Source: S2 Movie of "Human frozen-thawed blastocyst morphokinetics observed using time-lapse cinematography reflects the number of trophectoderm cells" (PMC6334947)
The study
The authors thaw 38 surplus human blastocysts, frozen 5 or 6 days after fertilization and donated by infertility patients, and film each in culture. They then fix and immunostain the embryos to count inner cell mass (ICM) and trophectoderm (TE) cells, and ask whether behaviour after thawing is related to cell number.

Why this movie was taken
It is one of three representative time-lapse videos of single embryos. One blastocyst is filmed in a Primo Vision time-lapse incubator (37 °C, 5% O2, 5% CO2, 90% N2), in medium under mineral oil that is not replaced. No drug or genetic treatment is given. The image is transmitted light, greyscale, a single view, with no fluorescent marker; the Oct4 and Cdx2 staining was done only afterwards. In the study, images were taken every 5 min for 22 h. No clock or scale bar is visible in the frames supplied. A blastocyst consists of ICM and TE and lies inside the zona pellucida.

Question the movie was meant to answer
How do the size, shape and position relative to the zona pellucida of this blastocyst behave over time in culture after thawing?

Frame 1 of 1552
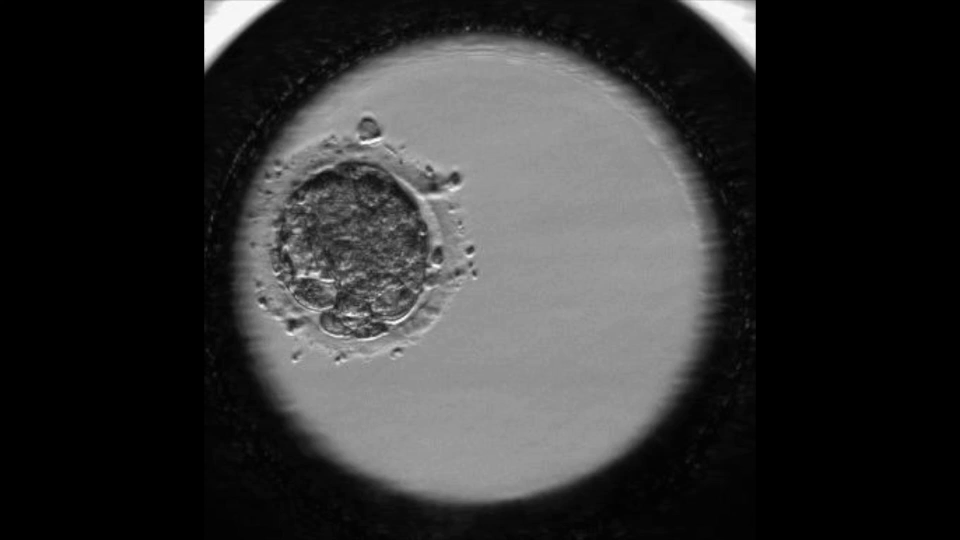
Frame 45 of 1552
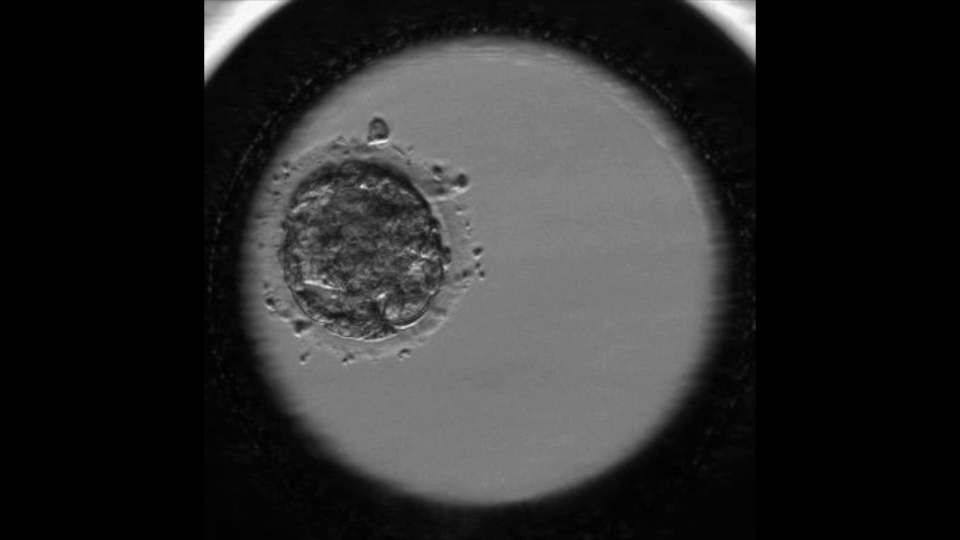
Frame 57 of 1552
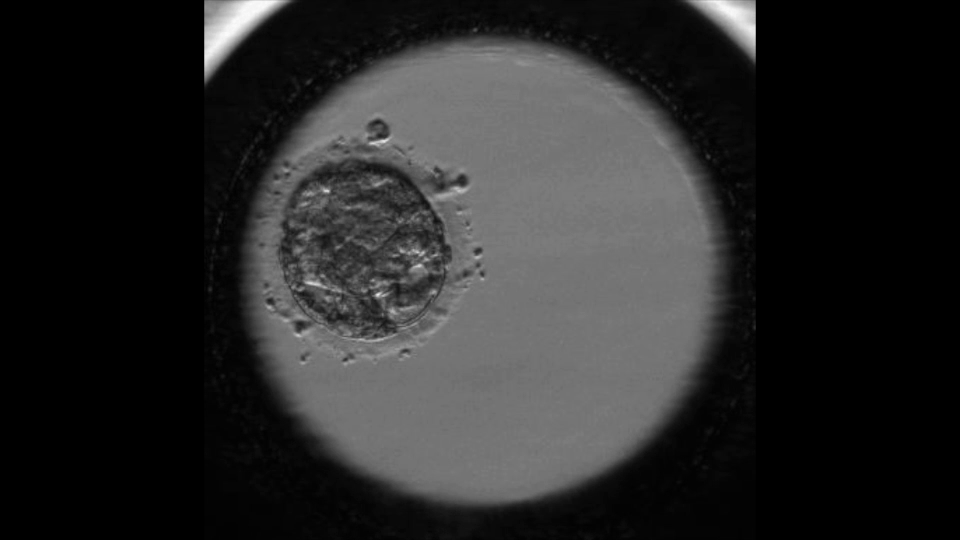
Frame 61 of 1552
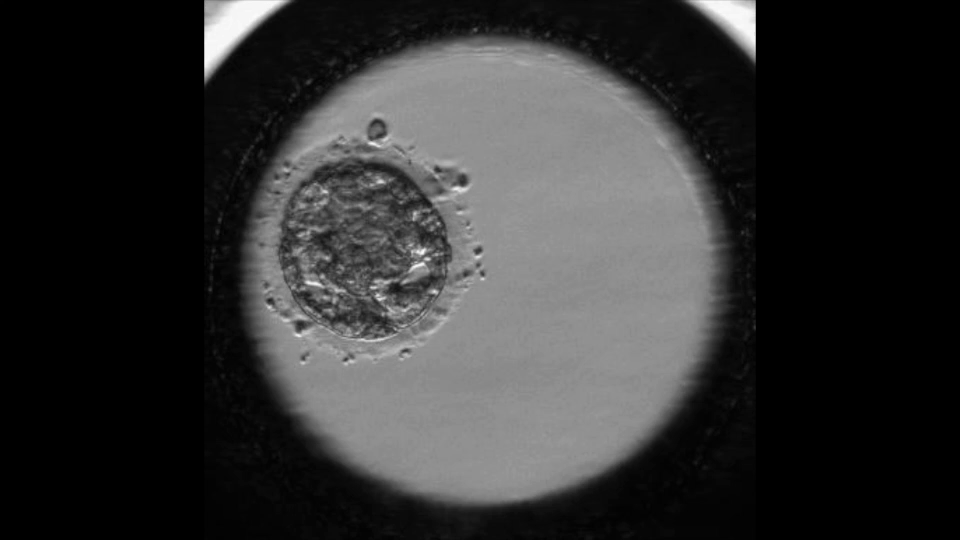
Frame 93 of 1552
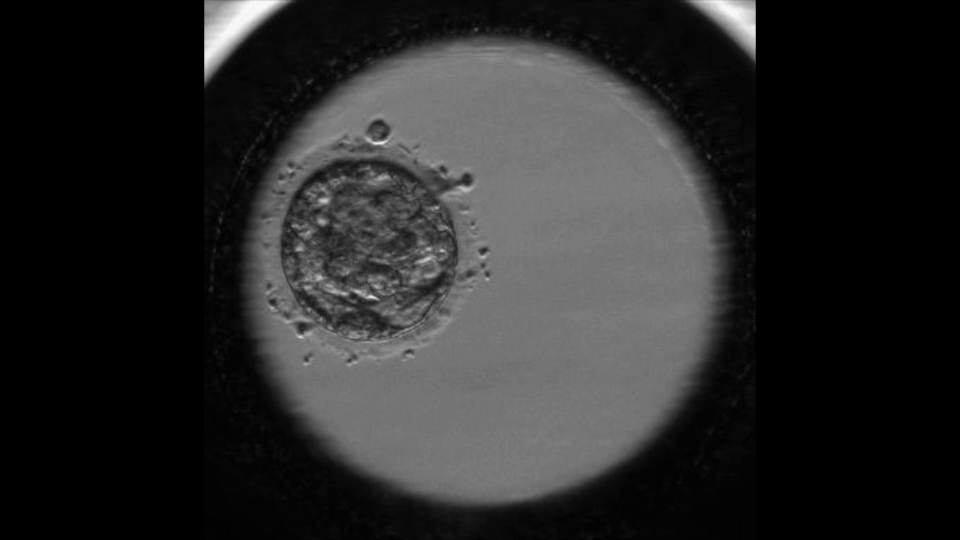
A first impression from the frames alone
A second strand or knob may cross the zona and anchor the embryo on the side that stays put in collapse. The notes describe one suspected crossing, under the outer cluster. The frames suggest another. At frame 1 a small dark knob sits in the gap and a streak runs from it across the zona toward outer bodies. A knob stays at about this place at 45, 61 and 222, and joins the embryo to the zona at 573, 817 and 841. At 1177-1195 a fine bright line there runs from the embryo's edge into the zona. In the three deep collapses the embryo stays nearest the zona around this side and withdraws from the opposite one. A persistent cell process, a trapped cell, or a track left by injection or an earlier procedure could act as a mechanical anchor and set the collapse direction. That the knob and the line are one structure is inference.

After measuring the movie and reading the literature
Trapped cell body stuck between embryo and shell
In one embryo a small cell-like body shows at the same place just inside the shell in three of three deep collapses, clearly tied to the embryo by a short stalk in one of them, but no strand is seen to cross the shell and whether the body steers the collapse was not tested.

A blastocyst sits inside a clear shell, the zona. This one repeatedly expands and collapses. The first reader proposed that a knob belongs to a strand crossing the zona and anchors the embryo, setting collapse direction. The decisive tests (focal stack, labels, cutting the stalk) cannot be run on this movie, so cause and identity stay untested.

The knob is real. The movie is 259 distinct images at 5-min spacing. Registered on zona bodies, a rounded body sits at one angle by the inner zona at frame 1 and in 3 of 3 deep collapses. In 1 of 3 a narrow dark stalk joins it to the embryo, cleanest for about 20 min: 60-78 grey levels at the knob angle against 101-137 in the gap. In the other two, knob and embryo touch and no stalk can be resolved.

The trans-zonal part fails. The streak lies 10-18 degrees from the knob, behind a bright halo, and other streaks cross the gap in the same projected way. The bright line at 1177-1195 runs along the knob's edge and fades within a few pixels of the inner zona, short of the outer edge.

The steering part is not supported, but not excluded. The contact sector is centred at 55, 70 and 75 degrees with the knob at 0; simulated reading error does not bring any of the three to the knob. At frame 1 the shrunken embryo is withdrawn from the knob, and bodies at 175 and 255 degrees lie where the embryo pulls farthest. Against my reading: the knob is on the near half in 3 of 3, with gaps of 17, 3 and 6 px against maxima of 40-42; in collapse 1 the mean direction is only 24 degrees away; and the discarded automatic outlines gave directions closer to the knob. No alternative is established: the inner cell mass fits poorly, and a cell cluster at 70-110 degrees fits collapses 2 and 3 but is left behind in collapse 1.

The simplest account is an excluded cell or fragment stuck to the inner zona with a transient process to the embryo. The source paper does not discuss this in the passages read, though Figs 1 and 2 show zona-adherent material in contracted embryos. Nearest in print are cells attached to the zona in bovine blastocysts, with human debris and perivitelline threads. S1 and S3 show no such anchor in sampled frames and cannot test direction. What is left is one modest example in one embryo.

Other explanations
1. Knob, streak and bright line are one process crossing the zona: about 5%. Against: the streak is 10-18 deg away behind a halo; the line stops at the inner surface. A thin out-of-focus strand is not excluded.
2. The knob is an anchor that sets collapse direction: about 10%. For: stalk in 1 of 3; the knob on the near half in 3 of 3; mean direction only 24 deg away in collapse 1. Against: the contact centre lies 55-75 deg away in 3 of 3; frame 1 is withdrawn from the knob; bodies at 175 and 255 deg sit where gaps are 18-39 px, so lying on the zona is not enough to hold the embryo. The decisive test, cutting the stalk, cannot be run.
3. Adhesion around the cell cluster at 70-110 deg (former bulge) holds that side: about 30%. For: gap 0-1 px at 85 deg in collapses 2 and 3. Against: 26 px there in collapse 1, where the cluster is left behind.
4. The ICM side stays put: about 15%. Against: the dark mass pointed to 315, 343 and 10 deg before the collapses.
5. ICSI or hatching track: under 5%. 33 of 38 embryos were conventional IVF; this one's method is not stated.
6. The streak alone is sperm or zona texture, in or out of plane: about 80% as the account of the streak; sperm heads on zona in Fig 5.

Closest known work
Nearest: PMC7813684 (opened, passages): bovine; over 42% of expanded blastocysts had perivitelline fragments, including cells detached from the embryo and attached to the zona. Same: zona-stuck bodies hidden in expanded blastocysts. Differs: bovine, mechanical separation, no collapse or stalk in the passages read. Left as new: the same site seen again in three collapses of one human embryo, with a stalk in one.
PMC10310642 (opened, passages): human cells or debris left in the zona after hatching; no mechanics.
PMC11232294 (opened, passages): review; perivitelline threads join zona to oolemma or blastomeres in 56-77% of embryos; excluded/extruded cells and collapse described. Differs: no anchoring of collapse in the passages read.
PMC7539487, PMC8356461: search listings only, not opened.
PMC6334947: source paper, opened.

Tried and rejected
Automatic embryo outlines mistook grey gap for embryo; discarded for hand readings, then tested with simulated reading error. ICM position as cause of direction fits poorly. The 85-deg cluster as holder fails in collapse 1. A knob-streak link was sought in registered and polar views, not found. Extension of the bright line through the zona was sought in radial profiles, not found. S1 and S3 viewed for the same structure. Searches for collapse direction or tethers found no match among the listings.

